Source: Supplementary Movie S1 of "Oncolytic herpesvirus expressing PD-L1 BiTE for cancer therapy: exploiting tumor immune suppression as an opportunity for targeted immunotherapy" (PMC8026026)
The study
The authors arm an oncolytic herpes simplex virus with a bispecific T cell engager (BiTE), a protein designed to link PD-L1 on target cells to CD3 on T cells, and test it on human tumor cells and macrophages.

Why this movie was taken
It is the uninfected control (no virus) for the infected co-cultures. DLD-1 human colorectal carcinoma cells are unlabelled (brightfield, grey); human monocyte-derived macrophages polarised to an M2-like phenotype with IL-10 are red (CellTrace Far-Red); autologous CD3+ T cells are blue (CellTrace Violet). A caspase-3 substrate, shown green, reports apoptosis. Single panel, 10x objective, one image every 15 min, stated to cover four days; the file has 231 frames, fewer than that implies, and no clock. The scale bar length is not stated for the movie.

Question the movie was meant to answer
How do the three cell types behave over time without virus, and does apoptosis signal appear, and if so in which cells?

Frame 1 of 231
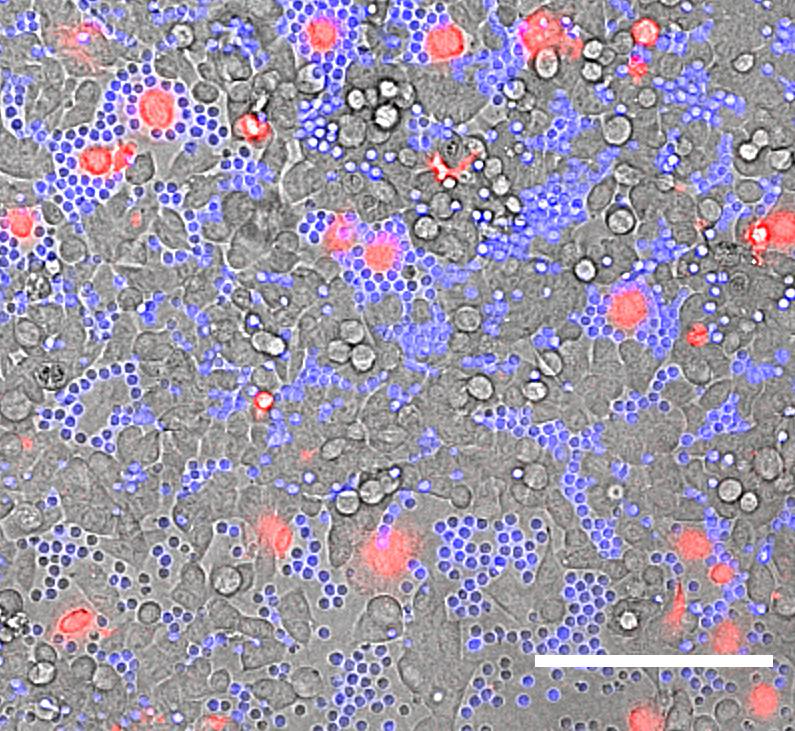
This co-culture models a tumor with its immune cells. DLD-1 carcinoma cells form an epithelial sheet, and their pale, close-fitting borders show that it is already nearly confluent, with cell-free gaps remaining mainly in the lower part of the field. Scattered among them are CellTrace Far-Red-labelled macrophages, which IL-10 has pushed toward an M2-like, typically immunosuppressive state; most are large and spread, a few compact. Far more numerous are the CellTrace Violet-labelled T cells, small, round and uniform, as expected of resting lymphocytes.

T cells normally kill after the T cell receptor-CD3 complex recognises antigen. A BiTE bypasses that specificity by tethering CD3 to PD-L1 on a target. Here no virus supplies one, so the film tests baseline behavior: growth, contact and spontaneous death. The T cells match the macrophages' donor but probably not DLD-1, so some alloreactivity remains possible.

At the start, T cells lie packed in gaps between tumor cells and ring several macrophages. That may reflect adhesion or simply settling into open space; one frame cannot show activation. No clear caspase-3 substrate signal is visible in any population. Rounded, refractile DLD-1 cells, some in pairs, could be dividing, loosely attached or dying without detectable caspase activity.

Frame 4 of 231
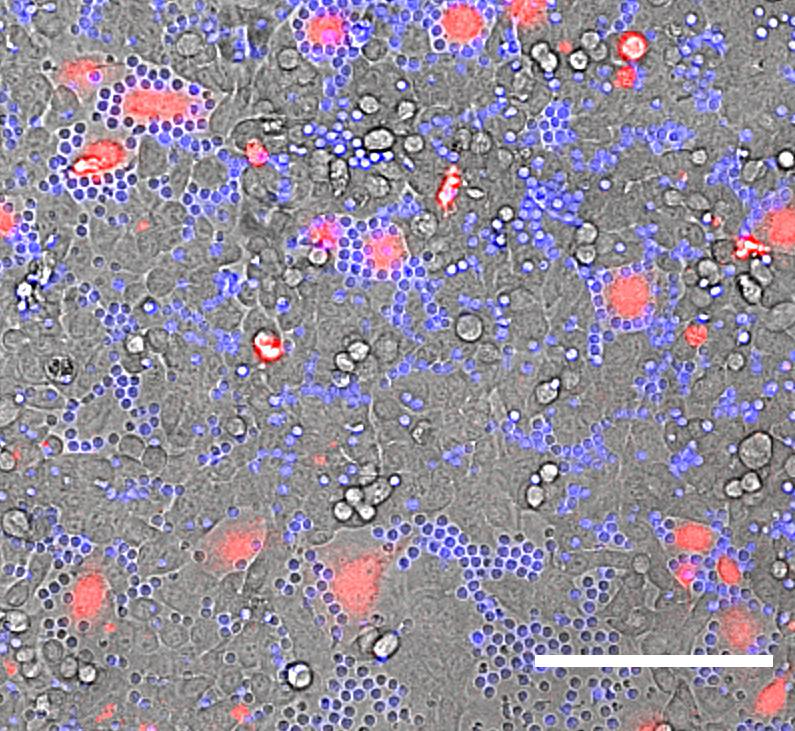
The culture is settling rather than reacting: over about 45 minutes, at the stated interval, adherent cells spread while T cells are rearranged around them. Several macrophages flatten by extending actin-driven lamellae. One near the upper left elongates from a round body, and the largest, beside the lower gap, broadens into an angular sheet. A compact macrophage in the left-center shifts and enlarges beside a refractile cell, so it could be sampling or engulfing it, but overlap would look the same.

T-cell rafts in the upper half loosen, and tumor borders there look flatter, probably as DLD-1 cells spread into the spaces. T-cell rings persist as macrophages change shape, which favors contact or adhesion over chance settling, though confinement remains possible. The T cells stay small and round, without obvious blast enlargement.

Just above the lower gap, a rounded DLD-1 cell is replaced by an adjoining pair, consistent with division. Caspase-3 signal remains absent, so there is no evidence of apoptotic killing yet.

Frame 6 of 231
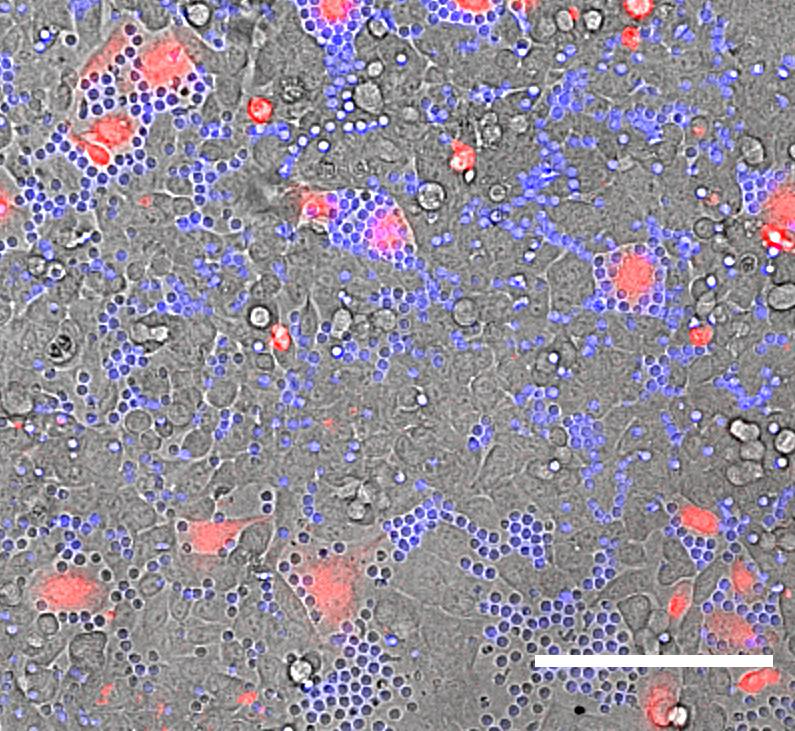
The macrophages are now carrying their T-cell contacts with them as they move. Within half an hour the group at the upper left draws closer, enclosing T cells between their bodies, and T cells crowd across the broad margin of one of the left-center pair. Because this packing follows the changing macrophage outlines, weak integrin-mediated adhesion or scanning seems more likely than pure settling. However, round cells could also collect on thin lamellae as low ground, and resting-sized T cells give no sign of activation. Another macrophage, left of the large angular one, draws out a pointed process, probably polarising to crawl.

The tumor sheet keeps growing and flattening. Left of center, one rounded DLD-1 cell becomes a doublet, then an apparently flattening pair, fitting division and re-adhesion. The rounded cluster above the large macrophage also loses its refractility, which argues that many such cells were dividing or loosely attached rather than dying. Caspase-3 signal remains undetected.

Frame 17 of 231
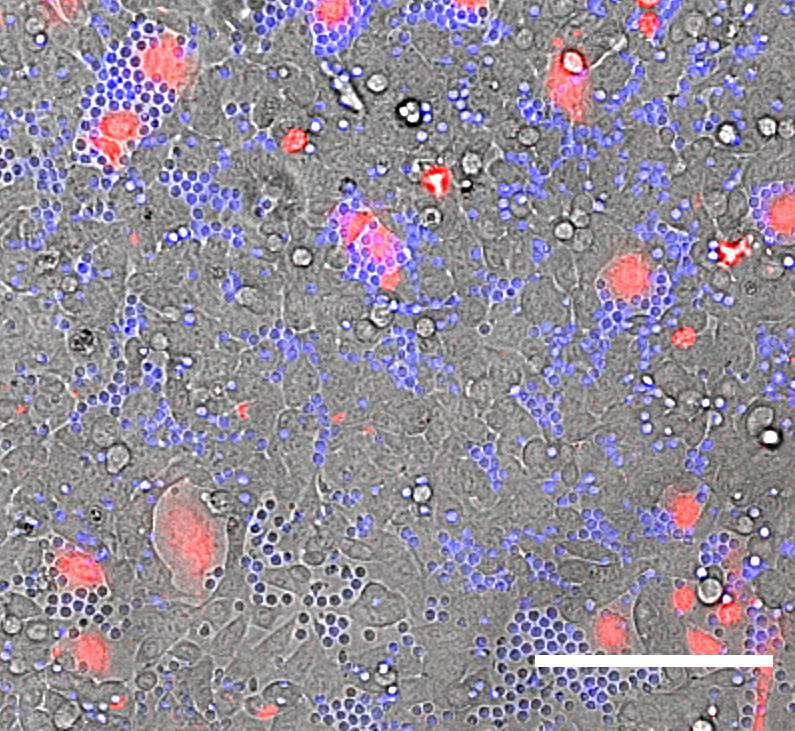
The macrophages are now patrolling, and their crawling, not T-cell attack, does most to reshape the culture. Over about 2.75 h, the large macrophage beside the lower gap polarises into a spindle, stretches a long, thin tail, then pulls it in and re-spreads as an oval sheet farther left. Actin protrusion at the front and myosin-driven rear retraction probably power this. Its neighbor moves away from its earlier pointed process, which was therefore more likely a trailing tail than a leading edge.

The relocated macrophage has few T cells at its margin, while many remain in the space it left. This weakens my claim that macrophages carry T cells with them; retention in low ground may explain much of the packing, although dense groups persist on other macrophages. DLD-1 cells narrow the gap by spreading and perhaps dividing.

A macrophage entering near the top meets a refractile cell, which could be early engulfment or overlap. T cells remain small, and caspase-3 signal is still absent.

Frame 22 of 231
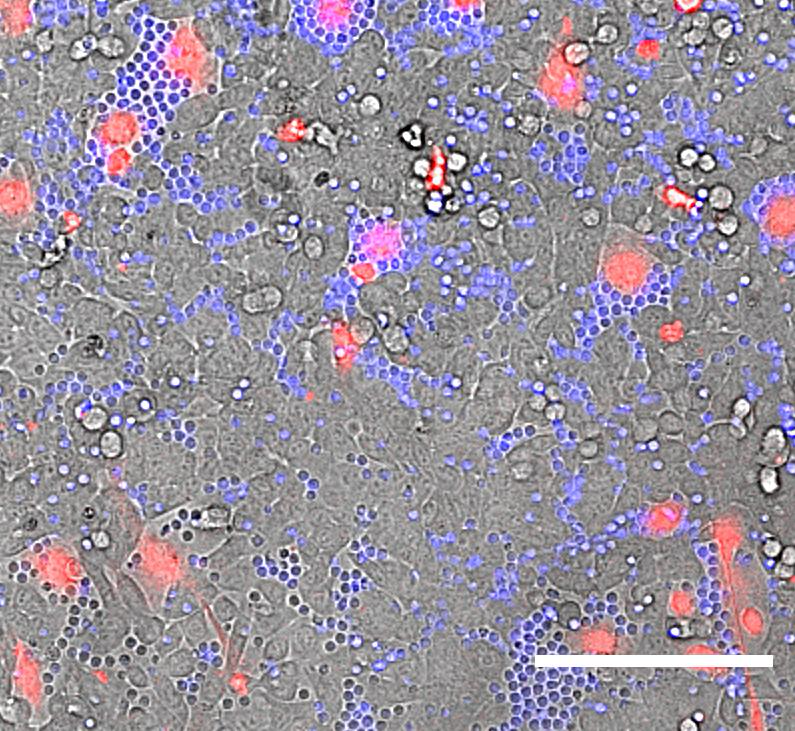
The macrophages keep remodelling their contacts, and one pair now separates. The left-center pair's lower member stretches out and crawls away over about 75 minutes, shortening again once clear. Most neighboring T cells stay on and around the slower partner, so T-cell contact seems loose, favoring stationary, spread macrophages rather than committing the cells to follow.

The compact macrophage above them gradually acquires a cluster of refractile cells, mostly within the first 45 minutes. It could be gathering loosened or dying DLD-1 cells for clearance, but uptake is not visible, and these cells could simply be adhering. The refractile cell over the upper macrophage is gone from it within one interval, so I now favor overlap or brief contact over engulfment there.

The large lower-left macrophage reverts from an oval to a tailed, polarised form, suggesting repeated protrusion and retraction cycles. T cells remain small, and no clear caspase-3 signal accompanies these contacts.

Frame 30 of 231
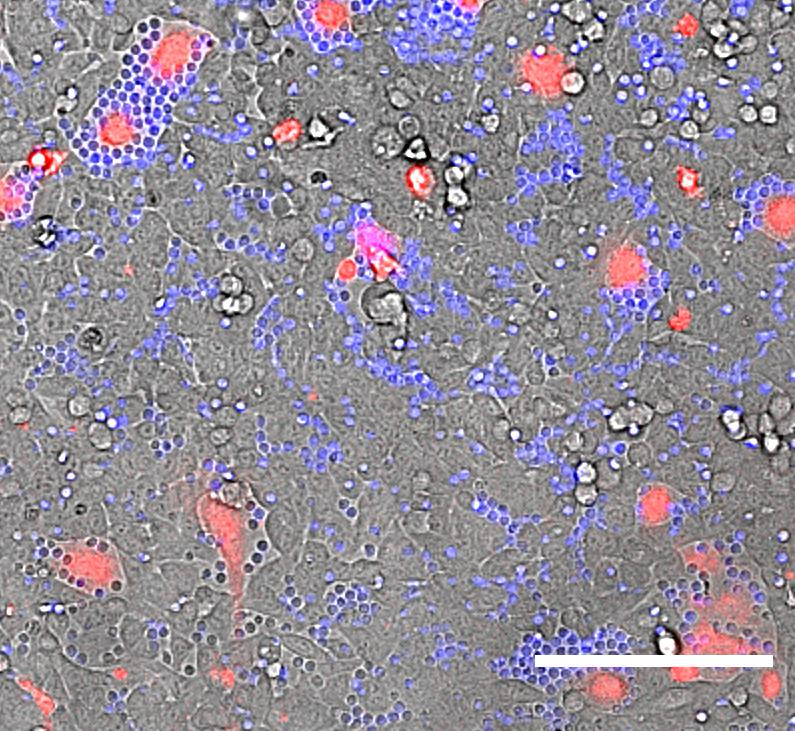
The macrophages keep cycling between crawling and spreading, and their separations prove reversible. Over about 2 h, the left-center wanderer first rounds up, then turns back and rejoins its partner in the last few frames. Last note's separation was therefore a brief excursion; local chemoattractants or random turning could explain the return.

At the lower right, the long spindle-shaped macrophage rapidly shortens and spreads into a thin sheet, and T cells then stud its margin. The lower-left macrophage retracts its tail, broadens while T cells appear around it, then shifts toward the tumor sheet and draws out a new tail. T-cell packing thus follows spreading, consistent with weak adhesion, low ground on thin lamellae, or both.

Refractile cells around the compact macrophage disperse partly, without clear engulfment, so loose attachment explains much of that cluster. T cells remain small, and caspase-3 signal is still undetected: contact alone is not producing visible apoptosis.

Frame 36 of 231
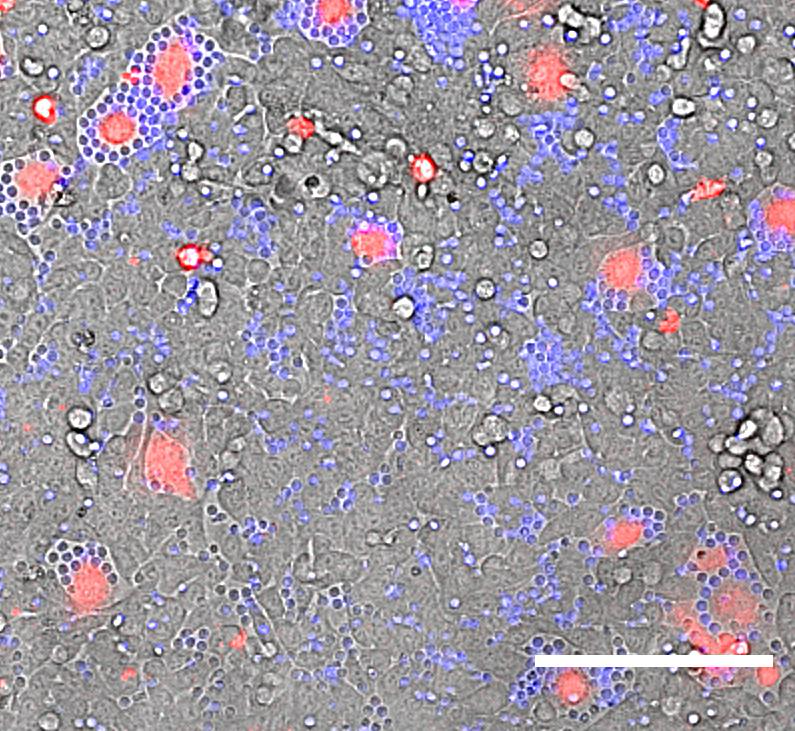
Two crawling modes now stand out among the macrophages. The lower-left cell moves like a large mesenchymal cell: its body advances toward the upper left for about an hour while a rear tail stretches thin, then the tail retracts sharply within one interval and the cell shortens. Rear adhesions probably hold until tension releases them. The left-center wanderer instead stays compact, darting from its partner in about 30 minutes toward refractile DLD-1 cells, then slowing beside them. The reunion in my last note was thus brief.

At the far left, a compact macrophage separates from a spread neighbor, which broadens beneath T cells and now has dark, granular material at its edge. That could be corpse clearance, but uptake is not resolved. Refractile DLD-1 cells gather at the right edge, probably by loose clumping.

T cells keep reshuffling yet remain small, and caspase-3 signal is still undetected, so contact remains tolerated.

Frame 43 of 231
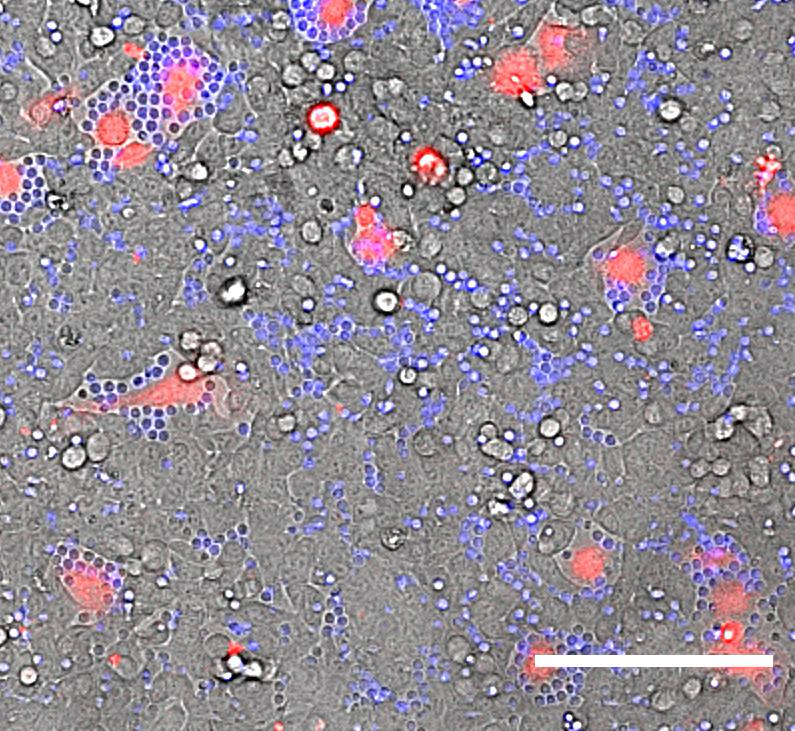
The large lower-left macrophage runs through another spread-then-crawl cycle. It broadens into a sheet for the first hour or so while T cells line its margin, then stretches into a tailed spindle within the last interval. Up to four refractile cells collect at its upper-right edge and stay beside it through that change. This contact is steadier than earlier ones and could precede clearance, but uptake is not resolved.

The compact wanderer leaves its refractile DLD-1 cell within one interval and reaches another compact macrophage. Two labelled bodies then become one bright, rounded one, through overlap or perhaps fusion. Near the top, a macrophage arriving from above pairs with another.

The right-edge DLD-1 clump loosens and loses refractility, probably by re-adhering, which argues against mass death there. The abandoned DLD-1 cell instead becomes compact and intensely refractile, so mitosis or death is possible.

Upper T-cell rafts thin out and the cells stay small. Caspase-3 signal remains undetected.

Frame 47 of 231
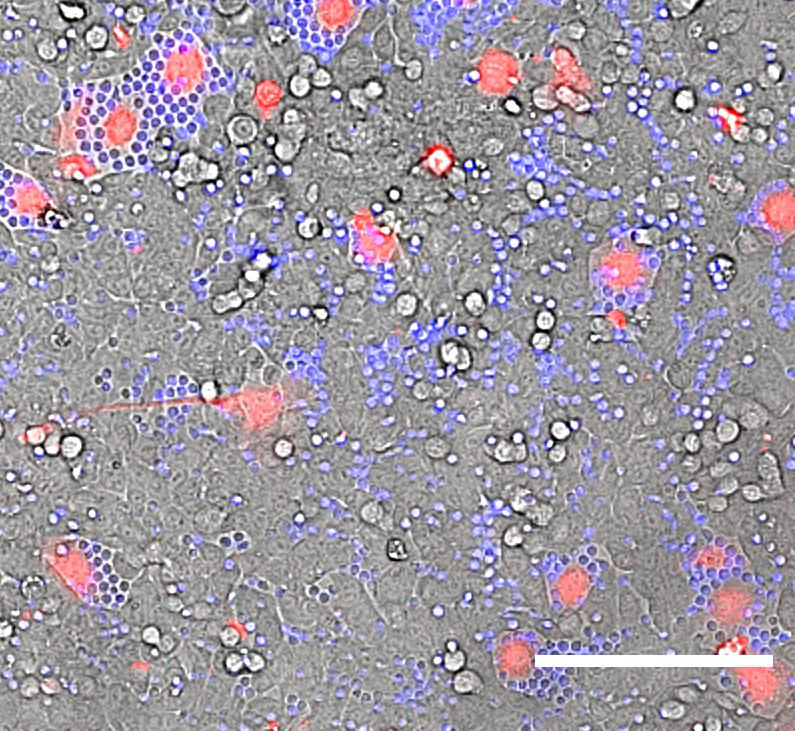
The large lower-left macrophage now crawls toward the center of the field, opposite to its earlier leftward advance. Over an hour its front lamella and body move ahead while the rear stretches into a thin tail, probably still anchored by adhesions. Most of its T cells stay behind along the tail. The refractile cells at its edge disperse within about 30 minutes, so the steadier contact I described does not look like clearance.

At the far left, a spread macrophage extends to the dark, granular material and now borders it, making corpse handling more plausible, though uptake is unresolved. The macrophages paired near the top draw apart.

A brightly refractile object left of center alternates between a short chain and a single bright body, then becomes a chain again. A loose DLD-1 clump tumbling explains this reversal better than division.

T cells remain small, and caspase-3 signal is undetected.

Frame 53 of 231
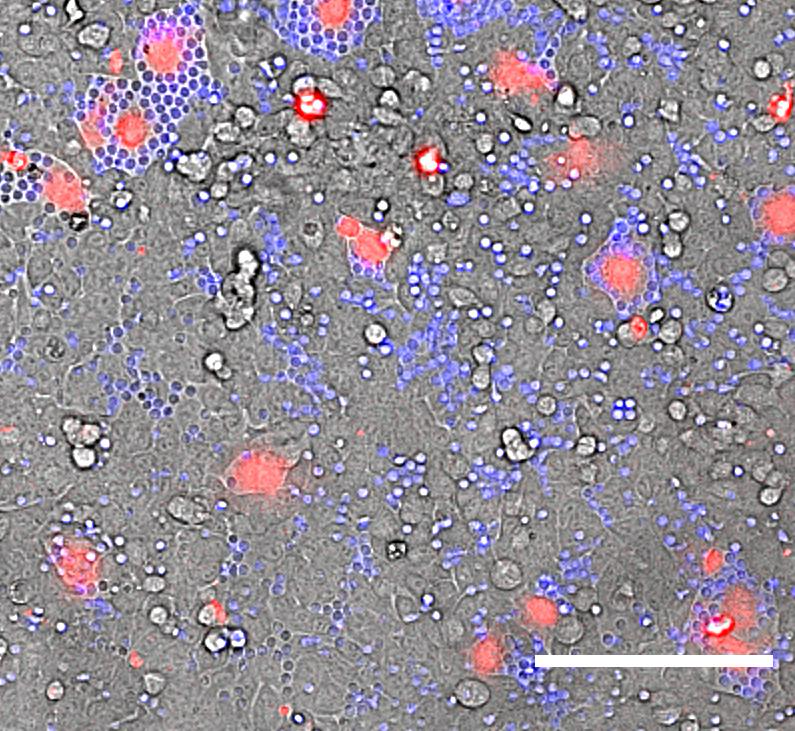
The large macrophage that was crawling toward the center completes its cycle. Over about 1.5 h its anchored tail holds for one interval, then largely retracts in the next, probably as rear adhesions fail under myosin tension. The cell re-spreads into a sheet and drifts toward the lower field. T cells remain where the tail lay and few collect on the new sheet, so spreading alone does not quickly recruit them, as I had implied.

At the far left, the dark granular material first lies over the macrophage body, then a compact dark body sits at its lower edge as the cell shifts. The macrophage may have handled debris without retaining it, but overlap could look the same, so engulfment remains unproven.

Near the top, one macrophage flattens and leaves its refractile partners, while a compact one becomes rounder and more refractile, suggesting weaker adhesion rather than necessarily death. T cells remain small, and caspase-3 signal is still undetected.

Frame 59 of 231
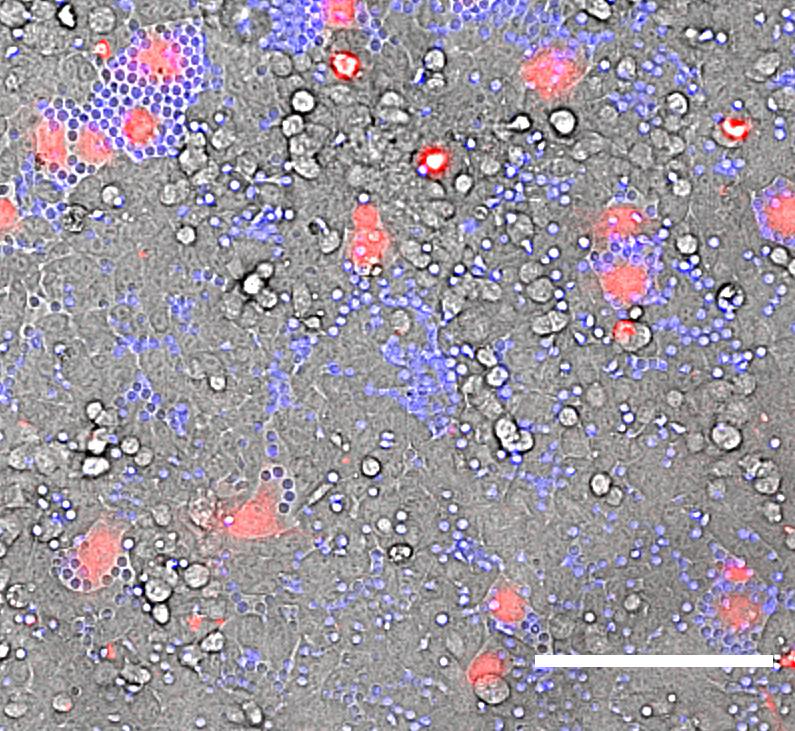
The central macrophage handles a probable corpse, but it does not clearly swallow it. It begins with a refractile, granular body against its side. Within two intervals that body is gone from the side and the macrophage turns lobed and bubbly. From frame 56, however, granular refractile material sits outside its lower edge, so the remains may simply have been broken up or moved around the cell. Some bright bodies within its outline carry CellTrace Violet and are therefore probably overlying T cells; others could be ruffles or ingested fragments. The absence of caspase-3 signal leaves the target's identity and cause of death open.

At the far left, another macrophage joins the upper-left T-cell-rich group over about an hour, leaving the dark material behind, which argues against retained engulfment there. Toward the upper right, a diffuse macrophage narrows and crawls to a T-cell-covered neighbor.

The large lower-left macrophage spreads, then extends an upward lobe that several T cells line within about 45 minutes. Recruitment to new lamellae can therefore occur, but lags spreading. T cells remain small, and caspase-3 signal is undetected.

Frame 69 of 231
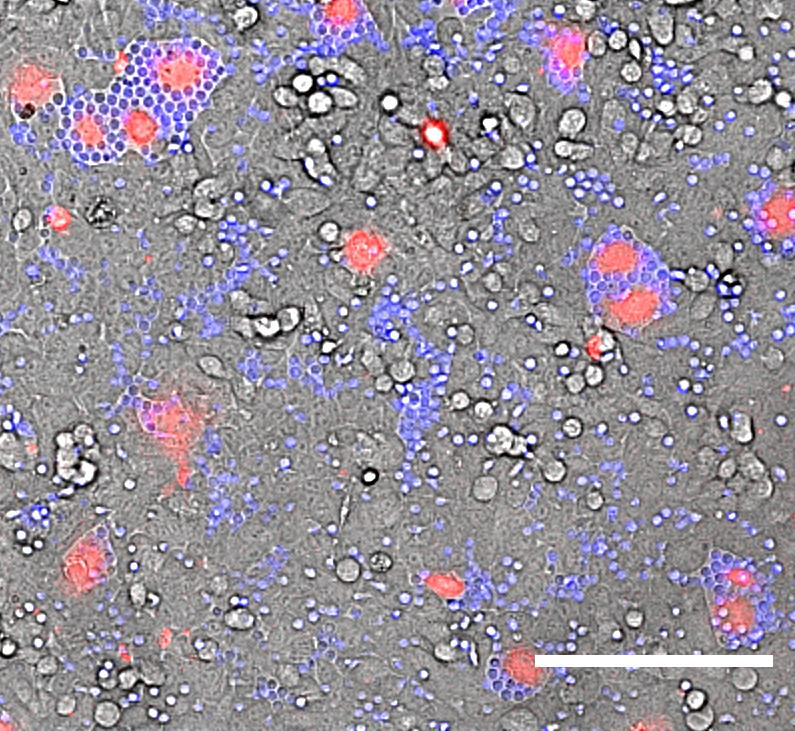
Macrophage pairs and groups now act as the main gathering points for T cells. The right-hand pair draws together within the first half hour, and T cells pack almost hexagonally inside its shared border. A similar island forms at the lower right after one macrophage leaves briefly and returns. T cells in these islands look darker than those elsewhere, so they may lie at another height, perhaps tucked beneath thin lamellae, though a focus difference could explain this.

The large lower-left macrophage first moves left across a granular, refractile body, then turns upward. The T-cell-lined lobe I called new lamella becomes its trailing tail; after it retracts, T cells remain behind. Others soon appear on the new front.

The central macrophage becomes compact, while granular remains stay outside its lower edge for most of the interval. This prolonged contact without visible uptake suggests slow or failed clearance. A far-left macrophage keeps a dark body beside it as it leaves its group, suggesting attachment or uptake. Caspase-3 signal remains undetected.

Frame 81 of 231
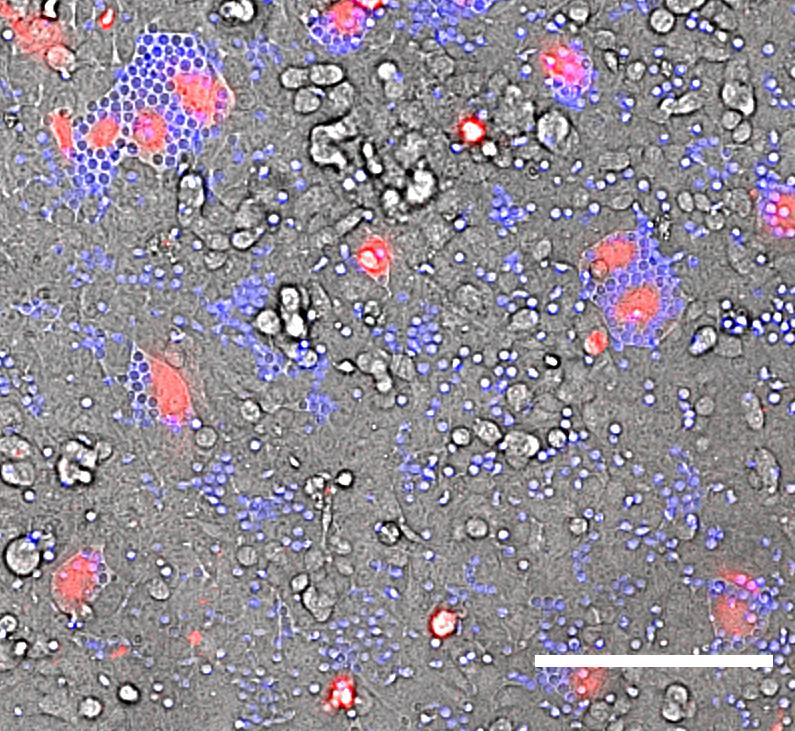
The macrophages now diverge: some hold stable T-cell islands while others round up. In the upper-left group, T cells keep their tight, darker packing for the whole 3 h and extend beyond the macrophage bodies, as a small fourth macrophage joins in the second half. Such persistence favors a shared thin lamella that traps or adheres to T cells, yet they stay small.

The central macrophage contracts around a bright core over the first 90 minutes and remains compact. A lower spindle-shaped one also becomes round and refractile. Both probably lose adhesion and cortical spreading; with no caspase-3 signal, rounding cannot be read as apoptosis.

Refractile DLD-1 cells gather into tighter clumps above the sheet, probably through cell-cell adhesion where space is limited. A compact macrophage briefly contacts a granular corpse-like body, then leaves; the body persists and only later breaks up, so its contact did not clear it. The far-left macrophage's dark body is also no longer clear, weakening my uptake suggestion.

